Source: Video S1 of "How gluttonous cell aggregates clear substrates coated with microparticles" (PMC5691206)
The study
The authors place three-dimensional aggregates of Ecad-GFP cells (mouse sarcoma S180 cells stably expressing E-cadherin-GFP) on adhesive, fibronectin-coated glass carrying settled microparticles. They vary particle size, material and surface density, and ask how cells and particles affect each other.

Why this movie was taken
It is the example for silica particles with carboxylate surface groups (SiO2Carbo1000, 1 µm diameter, unlabelled), which settled onto the glass before the aggregate was added. The particle surface density in this movie is not stated. It is a single bright-field view (grey levels only, no fluorescence) through a ×10 objective on an inverted microscope. The large dark round body near the centre of the first frame is the aggregate. One frame was taken every 10 min; the printed clock (hours:minutes) runs from 00:00 to 15:00. Scale bar 200 µm.

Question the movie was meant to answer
How do the aggregate and the particle-coated substrate around it change, if at all, over 15 h?

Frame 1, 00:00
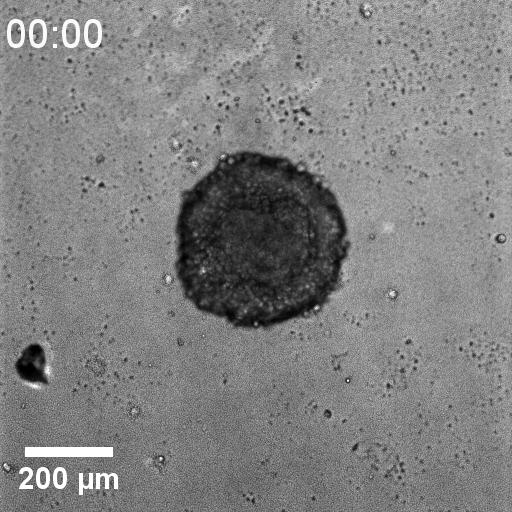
The aggregate is a living cell mass held together by E-cadherin, which binds neighbouring cells and links through catenins to their contractile actin cortex. That combination of cohesion and cortical tension makes such aggregates behave like a viscous drop and round up. Fibronectin on the glass offers a competing attachment through integrins. In other work, when cell-substrate adhesion wins over cell-cell adhesion, a cell monolayer spreads out of a sessile aggregate, a process called wetting (PMC13328296).

Here the cells will also meet loosely settled carboxylated silica beads. Cells could push them aside, bind them or engulf them, and beads covering fibronectin or occupying membrane could in turn alter adhesion and spreading. The movie tests which of these happens.

At 00:00 the aggregate is still compact and nearly circular, about 395 µm across, probably holding some ten thousand cells. It is thick enough to block most of the light. Its margin is sharp and slightly bumpy, with a few rounded, refractile cells loosely attached, and no spreading film is visible around it. The substrate carries fine grain and scattered dark specks right up to the margin. The grain probably includes the beads, but single 1 µm particles are barely resolvable here, and the larger specks may be clusters or debris. No bead-cleared zone is evident, so cells have not yet visibly reworked the substrate.

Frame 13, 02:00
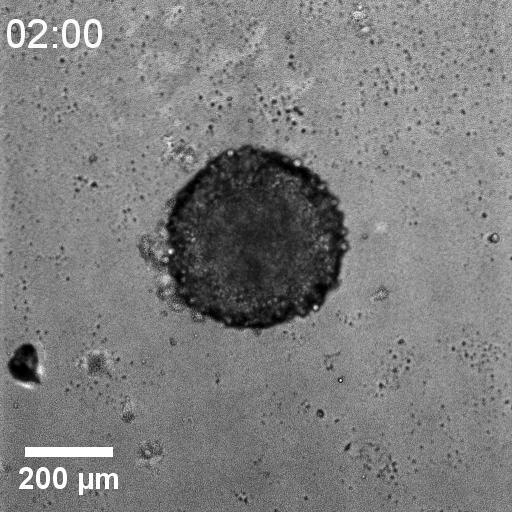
The aggregate is starting to wet the substrate, but only on one flank. Edge cells on the left begin to emerge at about 01:00. By 02:00 they form a thin, lobed fringe running down to the lower left, reaching roughly 60 µm beyond the dark mass, while most of the margin still has no film. These cells have probably engaged fibronectin through integrins and are pulling outward by actin-driven protrusion, still held to the mass by E-cadherin. The aggregate body broadens by only about 5% and stays nearly round, so cohesion still dominates its shape.

Isolated cells respond sooner: the rounded, refractile cell to the lower right has flattened into a grainy patch by 00:40. The fringe and several lone cells look strongly speckled, and one lone cell at lower left gains a dense dark centre. They may be gathering beads on their surface or engulfing them, though cell granules could contribute and bright-field cannot separate inside from outside. No clear bead-free band borders the aggregate yet.

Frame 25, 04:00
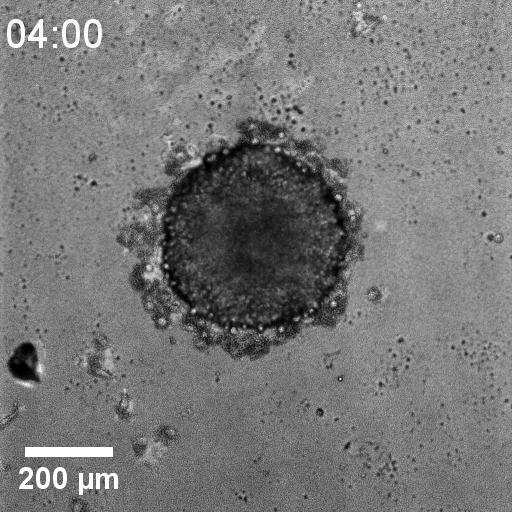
Wetting has spread from one flank to nearly the whole margin. Cells emerge along the lower edge by about 02:40, then at the top and right by 03:00. By 04:00 a lobed film rings the aggregate, reaching about 100 µm on the left, 60-70 µm above and below, and least on the right. The dark body has barely changed in width, so edge cells are leaving a still cohesive reservoir rather than the whole mass flattening. Neighbours mostly advance together, consistent with E-cadherin contacts holding while integrin-based traction pulls outward.

The bead question is also getting clearer. Leading cells are dark and densely speckled, while bright, smoother patches lie behind some of them on the left. At lower left, a single cell patch has become two dark cells flanking a bright area. This suggests that cells strip beads from the glass and carry them, on their surface or inside, leaving cleaned tracks, although thin cell areas could also look bright. Specks beyond the film remain in place, so removal seems to require contact.

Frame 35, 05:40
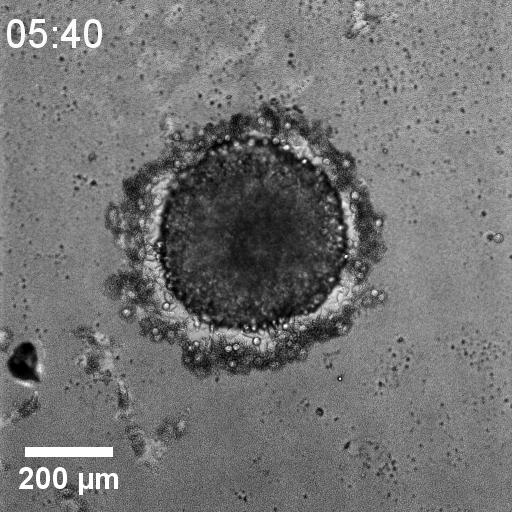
The spreading film has sorted into two zones: a dark, densely speckled outer band of cells and a bright, smooth zone behind it. The bright zone opens along the lower edge by 04:20 and at the lower right by 04:50. By 05:40 it borders most of the aggregate, about 20-45 µm wide, but is still missing along the upper left. It is brighter than the untouched glass outside, which supports the idea that the fine grain is a bead layer and that the first cells across take most of it up, by surface binding or engulfment.

Fine lines and strands cross the bright zone. They are probably borders of thin, bead-poor following cells or stretched tethers, so the band is likely still connected to the aggregate; bare glass in places cannot be excluded.

The front advances about 30-50 µm, least along the top, and the lagging right side now keeps up and reaches the lone rounded cell there. Carrying beads has therefore not stopped migration. The reservoir widens only slightly, and at lower left the two dark cells move farther apart.

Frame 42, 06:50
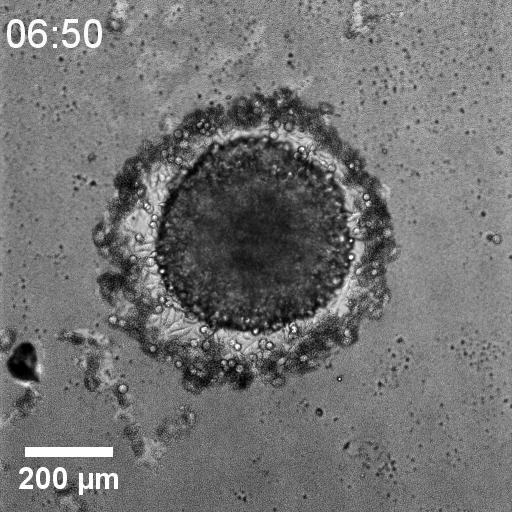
The aggregate keeps feeding a monolayer-like film, and most of the bright zone now looks like living tissue rather than bare glass. Elongated, largely radial cell outlines fill it, clearest at lower left, favouring the earlier idea of thin, bead-poor follower cells. They probably cross glass already stripped by the leaders and stretch under the leaders' outward traction, with E-cadherin contacts transmitting that pull. One smooth patch on the left, opening by about 06:20, has few outlines and could be a very thin cell or a local gap.

The bead-laden band moves outward as a nearly continuous ring, about 20-35 µm in 70 min on all sides, or roughly 24 µm/h. The bright zone widens behind it to roughly 50-70 µm on the left, but only about 15-35 µm on the right and top. The dark body broadens by only about 2%, so the reservoir is barely flattening while the film grows.

A lone dark cell above the aggregate now has a bright strip beside it, consistent with single cells also clearing beads.

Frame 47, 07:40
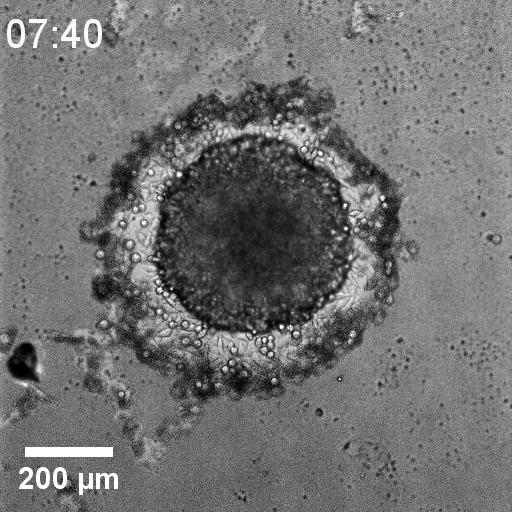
The aggregate is still exporting cells, but the dark mass has stayed close to 445 µm wide over these 50 minutes, so the reservoir shows almost no flattening. The bead-laden ring advances roughly 15-25 µm, similar to its earlier pace.

The main change is on the right, where the bright, bead-poor zone roughly doubles, to about 25-40 µm. It widens about as much as the front advances or slightly more, so the dark band directly to the right thins a little. Its rear cells have probably moved up behind the leaders, while follower cells spread over the stripped glass.

The smooth patch on the left fills with cells as another opens just below it by 07:30. The first patch lasted under an hour, fitting a thin cell or small gap that soon heals rather than a lasting tear.

More rounded, refractile cells sit on the film, including a cluster below the aggregate. They may be poorly attached, dividing or dying; no division is resolved. One cell on the right edges ahead of the ring, perhaps loosening its E-cadherin contacts.

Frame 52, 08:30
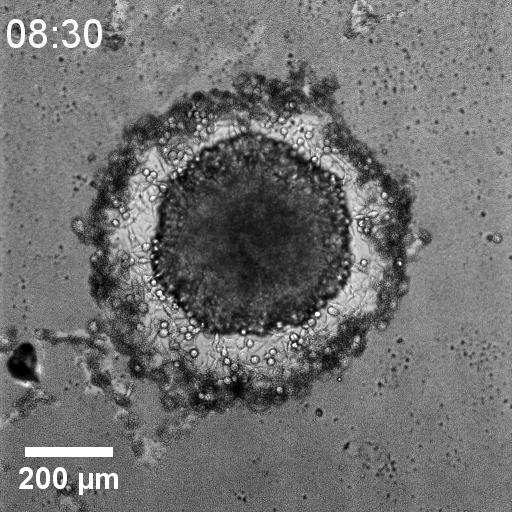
The aggregate continues to wet the glass as a connected film, with little flattening of the reservoir. The dark mass widens by no more than about 2%, while the bead-laden ring advances roughly 20-30 µm on most sides but only about 10 µm on the left. The bead-poor zone broadens beneath the aggregate to about 60-90 µm and also widens along the upper right margin, so thin followers are probably being drawn out as the loaded leaders pull away.

At lower left, the front reaches the string of speckled lone cells between about 08:00 and 08:30. The two begin to join, so cells that had cleared their own ground are being taken up into the film.

The film is still remodelling. Cells fill the smooth patches on the left by about 08:20, while a smooth strip spanned by fine radial strands appears along the aggregate's lower edge. The strands are probably cells stretched between reservoir and film, a sign of tension at that junction.

The cell ahead of the ring on the right moves about 30 µm and leaves a bright gap behind it, supporting bead removal by contact. The rounded cells clustered below disperse; they may be migrating or carried passively by the film.

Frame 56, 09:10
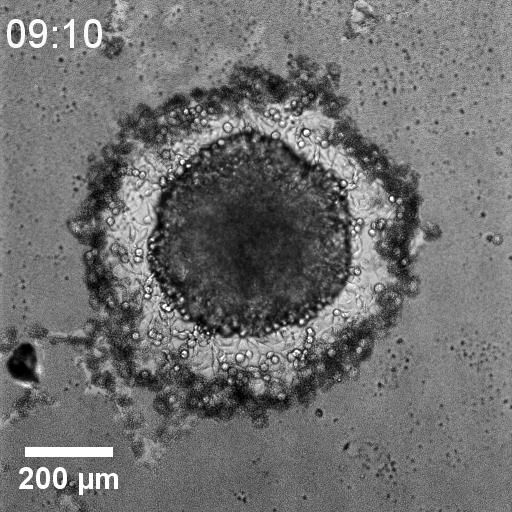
The aggregate keeps wetting the glass, and the film grows on the right and upper right mainly by adding bead-poor ground behind the leaders. The bead-poor zone there widens by about 15-25 µm, from roughly 45 to 60-65 µm, while the front advances about 15 µm. The loaded band keeps nearly the same thickness, so it is moving outward as a unit. Directly to the right, where the zone widens slightly more than the front advances, a few loaded cells that sat close to the aggregate also draw outward. Thin followers then spread over the stripped glass. Elsewhere the ring advances about 10-20 µm.

The reservoir yields unevenly. From about 08:50 its upper-right margin flattens into a shallow notch crossed by fine radial strands, probably where cells are being pulled or recruited into the film under tension. Its overall width grows by no more than about 3%, so bulk flattening remains slow.

The lone cell ahead on the right moves about 20 µm, keeping its bright track. The rounded-cell cluster inside the right band breaks up, but the state of these cells remains unresolved. At lower left, the speckled lone cells are now joined to the film.

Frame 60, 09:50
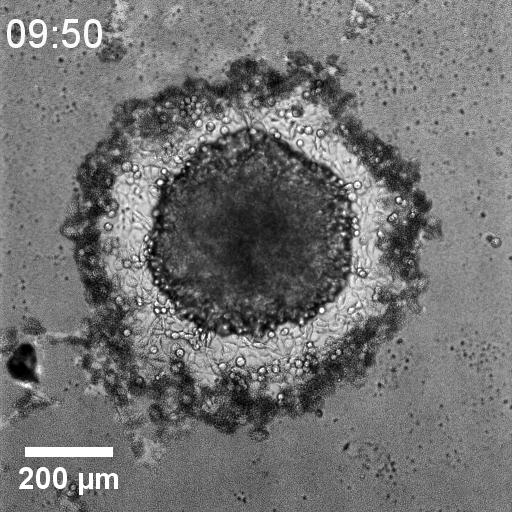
The aggregate keeps wetting the glass at an unchanged pace. The loaded ring advances about 15-25 µm on most sides, while the reservoir's width changes by only 1-2%. The film therefore still grows by exporting and stretching cells rather than by bulk flattening. On the left, the bead-poor zone widens by roughly 15 µm as the leaders move away, and elongated followers continue to span it.

The upper-right flattening persists and now ends in a pointed corner at the top of the reservoir. From about 09:20, fine strands join that corner to the film, and others cross the left junction by 09:40. Tension is probably concentrated where cells remain attached to both.

On the right, the ring nearly catches the lone leading cell, which barely moves, and closes most of the bright gap behind it. Its lead was therefore transient.

In the upper-left band, a rounded-cell cluster shifts outward about 25 µm, much like the nearby front. This favours passive carriage, though its health remains unresolved.

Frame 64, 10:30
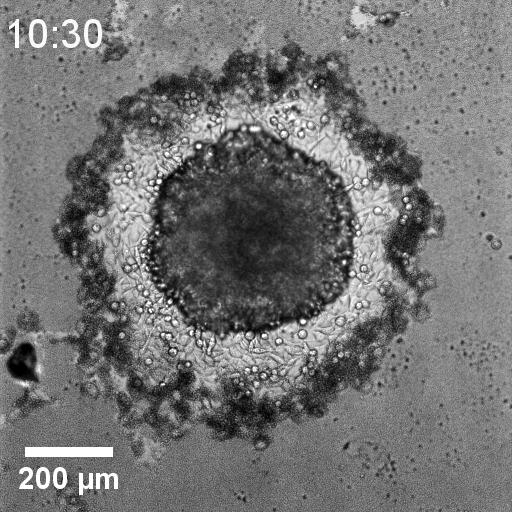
The aggregate is still wetting the glass at a similar pace, but the bead-laden leaders no longer form an even ring. The front gains roughly 10-20 µm and the reservoir's width does not measurably change. On the right, thin followers and bead-poor ground expand to about 80 µm wide, and the dark band parts into clumps. Bright film now nearly reaches the outer edge between two of them, and the left band begins to pinch at one point. Loaded cells probably pull in clusters, and neighbours may be separating as the perimeter lengthens, although the film behind stays continuous.

At top right, well beyond the film, a lone speckled cell is rounded by 10:10. Within the next 10 min it shifts some 40-60 µm as a compact, dark patch holding two adjacent refractile bodies, uncovering a large bright area. It probably snapped back from one side, and it may be dividing; two touching cells would look similar. Either way, cells can strip beads without followers, though surface binding and engulfment remain indistinguishable.

The reservoir's upper-left and lower-left margins flatten, with strands at the upper-left junction. Its pointed top blunts, so the sites of probable tension shift.

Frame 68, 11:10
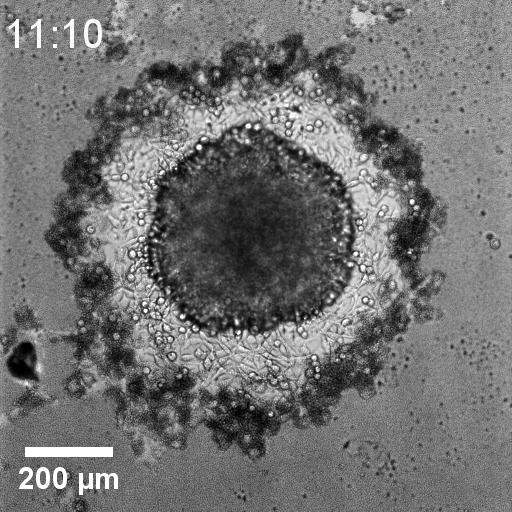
The aggregate keeps wetting the glass by exporting cells: the reservoir's width does not measurably change, while the front gains roughly 15-20 µm on the left, top and bottom. The loaded leaders continue to break into clumps, now on the left as well as the right. From about 10:40 a smooth film patch there widens between two dark clumps until the band is only a narrow bridge. Loaded cells probably pull outward in clusters while thin followers fill the lengthening perimeter.

On the right, the main front is slower, gaining only about 10 µm, but a speckled lobe just below it pushes out about 25-30 µm, so advance is becoming uneven around the ring. At upper left, the front moves out while the inner edge of the speckled zone nearly stays put, so loaded cells there appear to spread rather than compact.

At top right, the compact lone cell, or pair, loosens into a paler speckled patch beside its cleared area, with one refractile body and a separate dark part drifting apart. Its compaction was therefore reversible. Respreading after rounding fits a division or a simple retraction, and the beads appear to stay with the cells, though some release cannot be excluded.

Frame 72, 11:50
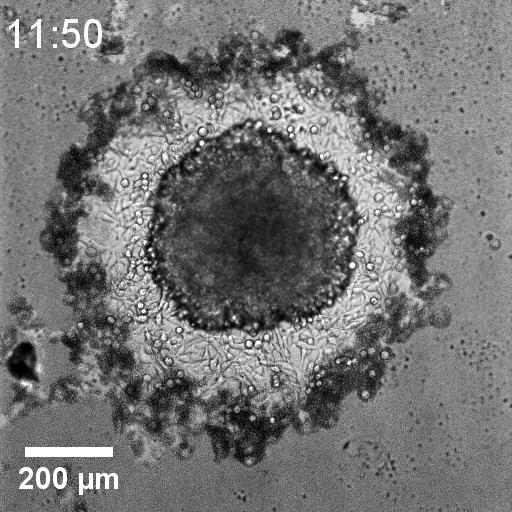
The aggregate keeps wetting the glass, with its connected film advancing unevenly. The front gains roughly 25-30 µm on the left and below but only about 10-20 µm elsewhere, while the reservoir's width stays the same within 2-3%.

Bead-loaded leaders keep separating into clumps. Beneath the aggregate, bright film now pushes between two dark clumps almost to the outer edge, and elongated followers fan radially behind them, which suggests that they stretch in the clumps' pull.

On the left, the smooth patch enlarges instead of filling, and from about 11:30 curved outlines border it. It may be a thin, well-spread cell or a gap rimmed by stretched cells. It has now persisted for over 40 min while growing, unlike the early patch on this side, which filled.

More rounded, refractile cells appear on the lower-right loaded band; division, detachment and death remain unresolved. A lone cell at upper left compacts beside a brighter strip, again fitting bead clearance without followers.

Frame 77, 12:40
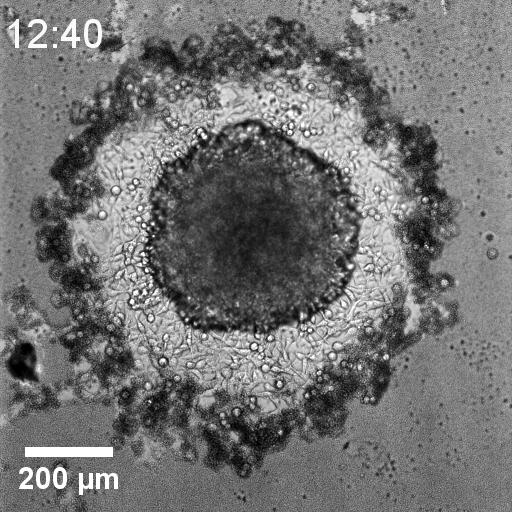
The aggregate keeps wetting the glass by exporting cells. The reservoir's width does not measurably change, while the loaded front gains roughly 20-25 µm at the top, bottom and right, and about 10-20 µm on most other sides. Twelve hours of bead contact have therefore not visibly stalled migration.

The front itself keeps loosening. On the upper right, where the gain is among the smallest, two loaded clumps move apart by about 12:20 and bright film fills the notch between them; a paler, speckled cell lies there by 12:40. At lower right, the protruding lobe pulls away from the main band, leaving a widening bright strip that is either bead-stripped glass or a very thin cell. Clumps probably pull in slightly different directions, straining the E-cadherin contacts between them.

Behind them, the reservoir's upper-right margin straightens and smooths again, suggesting tension along that edge. The smooth patch on the left persists with curved outlines inside it, which favours thin, well-spread cells over bare glass, at least in part.

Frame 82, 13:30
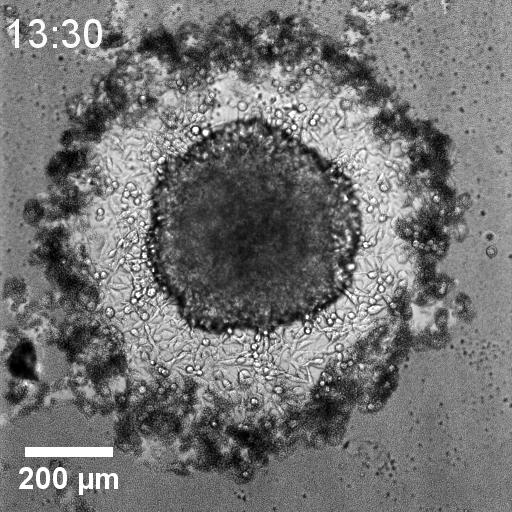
The aggregate keeps wetting the glass by exporting cells, and the loaded front gains about 15-25 µm on most sides, with the left slowest at about 10-15 µm. The reservoir's width does not measurably change.

On the upper right, the notch opened earlier between two loaded clumps closes. Its inner clump shifts outward and spreads until the dark band is nearly continuous again, and thin followers occupy the wider bead-poor zone behind. Clump separation can therefore reverse, probably as neighbours spread into the opening and renew contact.

The lower-right lobe goes the other way: it breaks into small speckled patches around an enlarging bright area, with one patch standing about 30-35 µm farther out. Cohesion has probably failed locally there, although very thin links could remain.

On the left, the smooth patch loses its clear outline and gains film-like texture, so it has probably been filled by followers. Radial strands persist at the reservoir's right and lower edges, consistent with continuing tension.

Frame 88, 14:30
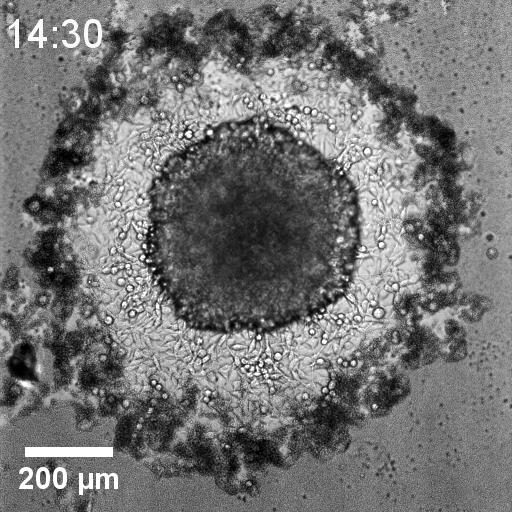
The aggregate keeps wetting the glass by exporting cells: the reservoir's width does not measurably change, while the loaded front gains roughly 15-35 µm, clearly most on the right and upper right. There, thin followers occupy another 10-20 µm of bead-poor ground. A loaded clump that lags inside the band moves out more slowly than the front, so the band thickens at that point. Followers still keep pace behind the leaders, but loaded cells are being strung out rather than drawn into line.

Elsewhere loaded cells continue to cluster. Along the top, the front separates into three distinct lobes, probably clumps pulling somewhat independently while the film behind remains continuous.

At lower right, the outermost speckled patch moves another 30-40 µm outward, but loaded cells behind it advance and narrow the bright area, with fine strands crossing it by 14:30. The break I suggested there was thus at most partial or temporary.

Strands bundle at the reservoir's upper-right shoulder from about 13:50, suggesting that tension is again focused there. At lower left, where the film took up lone cells hours earlier, the loaded band is broad and patchy.

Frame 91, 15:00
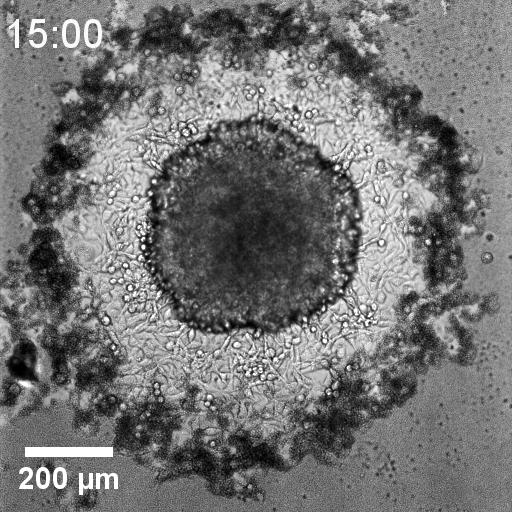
The aggregate ends the movie still wetting the glass by exporting cells: over this half hour the front gains about 5-15 µm on most sides, while the reservoir's width does not change.

Loaded leaders keep both parting and rejoining. On the left, bright film pushes between two clumps until only a narrow dark neck joins them. Along the top, the three lobes spread back into a nearly continuous band. At upper left, a speckled cell pushes out from about 14:40, opening a bright patch behind it. At lower right, the outermost patch moves about 15-20 µm but is now linked to the band by a dark arm, so cohesion there was strained rather than lost. Elongated cells gather at the reservoir's upper-left shoulder, probably a new focus of tension.

Over 15 h, the reservoir widened only from about 395 to 450-470 µm, nearly all of it by about 09:00, while the film reached about 1.1 mm across at a steady rate near 24 µm/h. Beads did not prevent spreading; leaders apparently stripped and carried them, whether bound or engulfed, leaving cleared ground for bead-poor followers.

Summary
An E-cadherin-bound cell aggregate behaves like a cohesive drop that integrin-fibronectin adhesion, probably, draws into a film. At 00:00 it is compact, about 395 µm wide. Cells emerge on the left from about 01:00 and ring most of the margin by 04:00.

The first cells become dark and speckled, apparently gathering beads on contact. From 04:20 a bright, bead-poor zone opens behind them and borders most of the aggregate by 05:40. By 06:50 elongated follower cells fill most of it, so it is largely tissue rather than bare glass. The front then advances at a steady 24-25 µm/h and takes up the lone cells at lower left from about 08:00-09:00. From about 10:30 the loaded rim breaks into clumps that part and rejoin, while the film behind stays mostly continuous.

By 15:00 the film is about 1.1 mm across, but the dark reservoir is only about 450-470 µm wide and has barely changed since about 09:00. Most spreading therefore comes from exporting and stretching cells rather than from flattening of the mass. Strands at the reservoir edge suggest tension there.

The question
The movie answers the descriptive question clearly. The aggregate spreads as a film from a reservoir that widens by only some 15%, while its leading cells collect the bead layer and leave a cleared area behind (compare 00:00, 06:50, 09:50 and 15:00). Glass beyond cell contact keeps its grain, and lone cells also leave bright tracks (10:30), so clearing needs cells. The paper's two fluorescent-bead movies (PsCarbo1000 and PsAmine200) support this reading: bead signal piles up in a ring at the advancing front and is largely lost behind it.

The mechanism is answered only partly. Single beads are barely resolved, and surface binding cannot be separated from engulfment, although a cell-carried load fits better than beads simply pushed ahead. The beads did not prevent spreading, but without a matched bead-free control the movie cannot show whether they slowed or altered it.

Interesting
1. The loaded rim stays several cells deep and widens, roughly from 70-80 to 105-115 µm between 06:50 and 15:00, as the swept area grows. Leaders may fill up and pass clearing to the cells behind, or loaded cells may divide or spread. The widening is moderately clear, though its size depends on where the rim's inner edge is set; the cause is uncertain. Fluorescent beads at several densities, with per-cell counts and an outside-only quench, would test this.

2. The rim separates into clumps that rejoin (10:30-15:00). Beads could weaken adhesion or cell contacts, or the lengthening perimeter could strain them. The clumping is clear; its cause is uncertain. The bead signal in the two fluorescent-bead movies is also clumped, but they too lack a bead-free comparison. Bead-free controls, Ecad-GFP imaging at clump borders and traction-force measurements would help.

3. Rounded, refractile cells become common on the film. Their number rises several-fold from 06:50 to 15:00, but roughly in step with the film's area, so they need not be accumulating. They could be dividing, dying or poorly attached cells squeezed from the film. One loaded lone cell at top right rounds up, shows two refractile bodies at 10:20 and respreads by 11:10, which suggests division but does not prove it. A histone reporter with a live death dye, compared with and without beads, would distinguish these and show whether daughters share the load.

